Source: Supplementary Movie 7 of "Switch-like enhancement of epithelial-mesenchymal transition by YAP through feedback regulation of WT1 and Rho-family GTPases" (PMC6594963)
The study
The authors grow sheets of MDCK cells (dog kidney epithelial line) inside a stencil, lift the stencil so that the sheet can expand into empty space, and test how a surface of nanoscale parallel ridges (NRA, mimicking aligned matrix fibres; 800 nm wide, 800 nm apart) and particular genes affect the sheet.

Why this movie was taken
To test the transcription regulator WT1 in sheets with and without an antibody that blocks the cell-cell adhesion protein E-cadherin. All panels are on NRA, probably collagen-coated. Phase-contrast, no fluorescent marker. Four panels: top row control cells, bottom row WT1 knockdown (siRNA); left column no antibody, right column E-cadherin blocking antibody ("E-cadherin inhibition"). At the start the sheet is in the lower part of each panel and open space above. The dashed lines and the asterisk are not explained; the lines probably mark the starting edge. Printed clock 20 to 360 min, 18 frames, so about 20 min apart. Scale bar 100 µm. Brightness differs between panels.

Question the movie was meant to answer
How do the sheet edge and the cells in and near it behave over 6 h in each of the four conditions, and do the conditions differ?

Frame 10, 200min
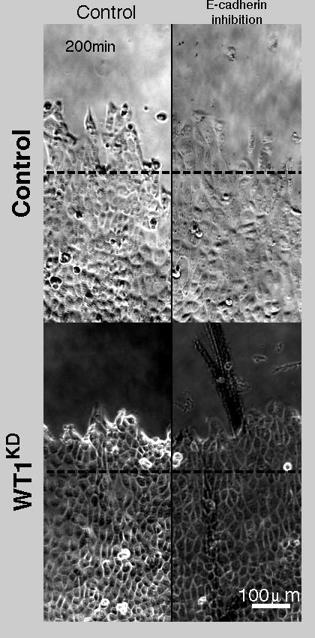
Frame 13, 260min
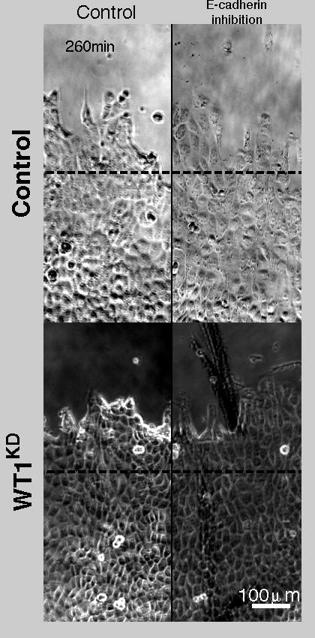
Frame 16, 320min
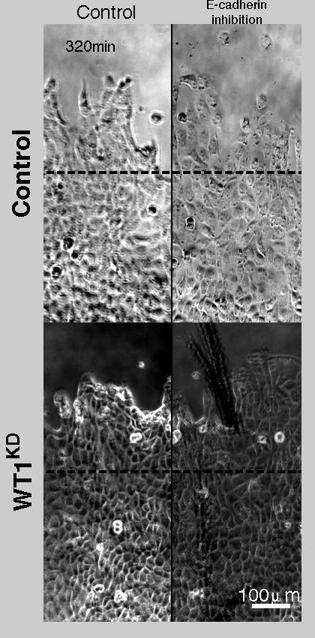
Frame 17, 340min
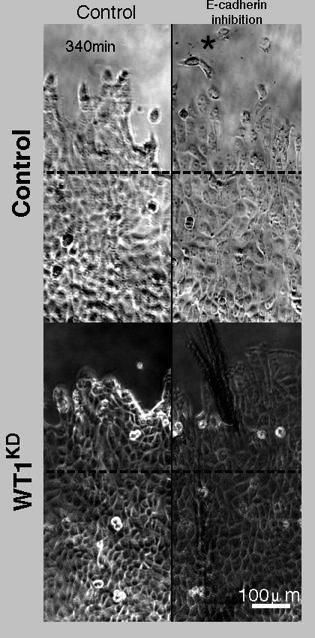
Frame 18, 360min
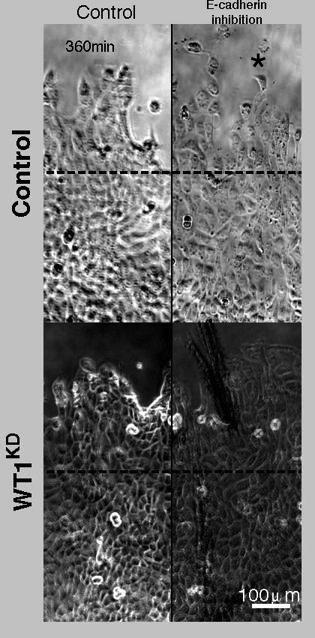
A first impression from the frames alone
E-cadherin antibody goes with weak deep movement in both genotypes although the fronts keep advancing. Seen: from 260 to 320 min, deep cells advance about 20 to 28 µm without antibody but only about 5 to 10 µm with it, in control and WT1-knockdown sheets alike, while antibody-treated fronts move at least as far. Inference: the antibody may shorten the distance over which force or movement is passed back without scattering the cells. That would mean it also acts in the knockdown sheet, so failure to disperse there is not simply an inactive antibody. Advance without deep movement needs the area to come from flattening and stretching near the front.

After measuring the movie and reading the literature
Antibody-linked weak deep movement does not repeat
In this movie cells about 300 µm behind the edge move less in both E-cadherin-antibody panels, but neither of the two antibody pairs in the sister movie clearly repeats it and the paper's own graph shows the opposite, so one sheet per condition cannot support an antibody effect.

When a stencil is lifted, cells at the edge of an MDCK sheet move first and those behind follow later. The reader noticed that in both antibody panels the deep cells hardly follow although the edge advances.

First, what is missing: the claim needs replicate, density-matched sheets with an isotype control and a measure of force or correlation length. None can be had from these files. The one repeat that can be run, movie 6, came out against it.

The pixels of movie 7 agree with the reader in 2 of 2 pairs. From 260 to 320 min, 270-360 µm behind the line, cells advance 19 (control) and 24 µm/h (WT1KD) without antibody, but 4 and 6 µm/h with it. Near the line the pairs differ less: 21 vs 21, 23 vs 17. Fronts gain similar distances (25 vs 28, 38 vs 39 µm; approximate). Before 200 min deep cells are nearly still in all four panels, so what differs is whether movement has arrived. Drift is under 1 µm where it can be measured, and the tracker recovers a known shift. A fibre explains part of the WT1KD antibody panel, but not the control one.

Movie 6 uses the antibody on control and YAP-knockdown sheets. There the deficit is seen in 0 of 2 pairs: 30 vs 26 µm/h in control (overlapping intervals) and 7 vs 29 in knockdown (wider search agrees). Tracking is poorer in those antibody panels. The paper's Fig. 2f also shows higher speed with antibody at about 300 µm in both genotypes, though it plots unsigned speed over 6 h. Four untreated control sheets range from 7 to 30 µm/h. What speaks the other way: both movie-7 antibody panels lie below all four at this hour, although an untreated sheet in movie 10 was at 0.4 µm/h an hour earlier.

The paper uses movie 7 for marginal speed and scattering (Fig. 4e,f), and its Discussion already suggests that finger forces may not reach deeper cells when E-cadherin engagement is low. Antibody-reduced coordination is published for mouse skin layers (PMC8307614), and density-governed deep movement for MDCK (PMC5990758).

I commit to variation between single sheets, about 75%; a true antibody limit on inward spread, about 10%. The cause is untested. The inference that the antibody must be active in WT1-knockdown cells rests on one sheet and is not shown. Whether the extra area comes from stretching near the front was not measured.

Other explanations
1. Antibody shortens the range over which movement or force is passed back. For: 2 of 2 pairs in this movie; antibody lowers neighbour coordination in mouse skin layers (PMC8307614). Against: 0 of 2 pairs in movie 6 and Fig. 2f opposite. Force was not measured and correlation length was not computed by me, so coupling itself is untested. About 10%. 
2. Fibre and scale-bar masking in WT1KD + antibody. For: left of the fibre is slower from 30 to 270 µm. Against: control + antibody has no fibre and shows the same deficit. A part-cause in one panel; about 5% as the main cause. 
3. Cell density. Crude blob counts at 150-330 µm: 12 vs 12 (control), 16 vs 14 (WT1KD) dark blobs per 10,000 µm², no gross mismatch; the detector was not checked by hand counts. About 8%. 
4. Drift or tracking failure. Vertical drift under 1 µm where measurable, median r about 0.9, synthetic shift recovered. About 2%.

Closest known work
PMC6594963 (source, opened): same cells, ridges and antibody; plots higher deep speed with antibody (control, YAPKD) and suggests forces may not reach submarginal cells. Differs: no depth profile for WT1KD with antibody. 
PMC8307614 (opened, passages; nearest outside paper): E-cadherin blocking antibody lowers coordination in mouse keratinocyte layers with little effect on baseline speed. Differs: no ridges, no WT1, no deep-movement deficit in the passages read. 
PMC5990758 (opened, passages): deep MDCK movement depends on density, with backward velocity waves. Differs: no antibody. 
PMC8151941 (abstract only): E-cadherin re-expression raises motility and directionality of free-edge migration in gastric cancer cells. 
Left as new: only an unreplicated low deep advance in two single sheets.

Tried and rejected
Drift as cause: too small where landmarks exist. Search-window clipping in movie 6: a wider window kept the 260-320 min result, not the 80-200 min value. Fibre as sole cause: the control pair has none. Gross density mismatch: not seen by a crude count. Movie 8's untreated control is visibly the same sheet as movie 6's control and movie 1's NRA panel, so it was not counted again. The YAPKD sheet without antibody in movies 5 and 6 also looks the same, yet gave 13.1 and 7.2 µm/h: crop and scale alone can shift a deep value by about 6 µm/h. Summed landmark drift over all frames failed late, when cells covered the features, and was not used. One script failed on greyscale images.

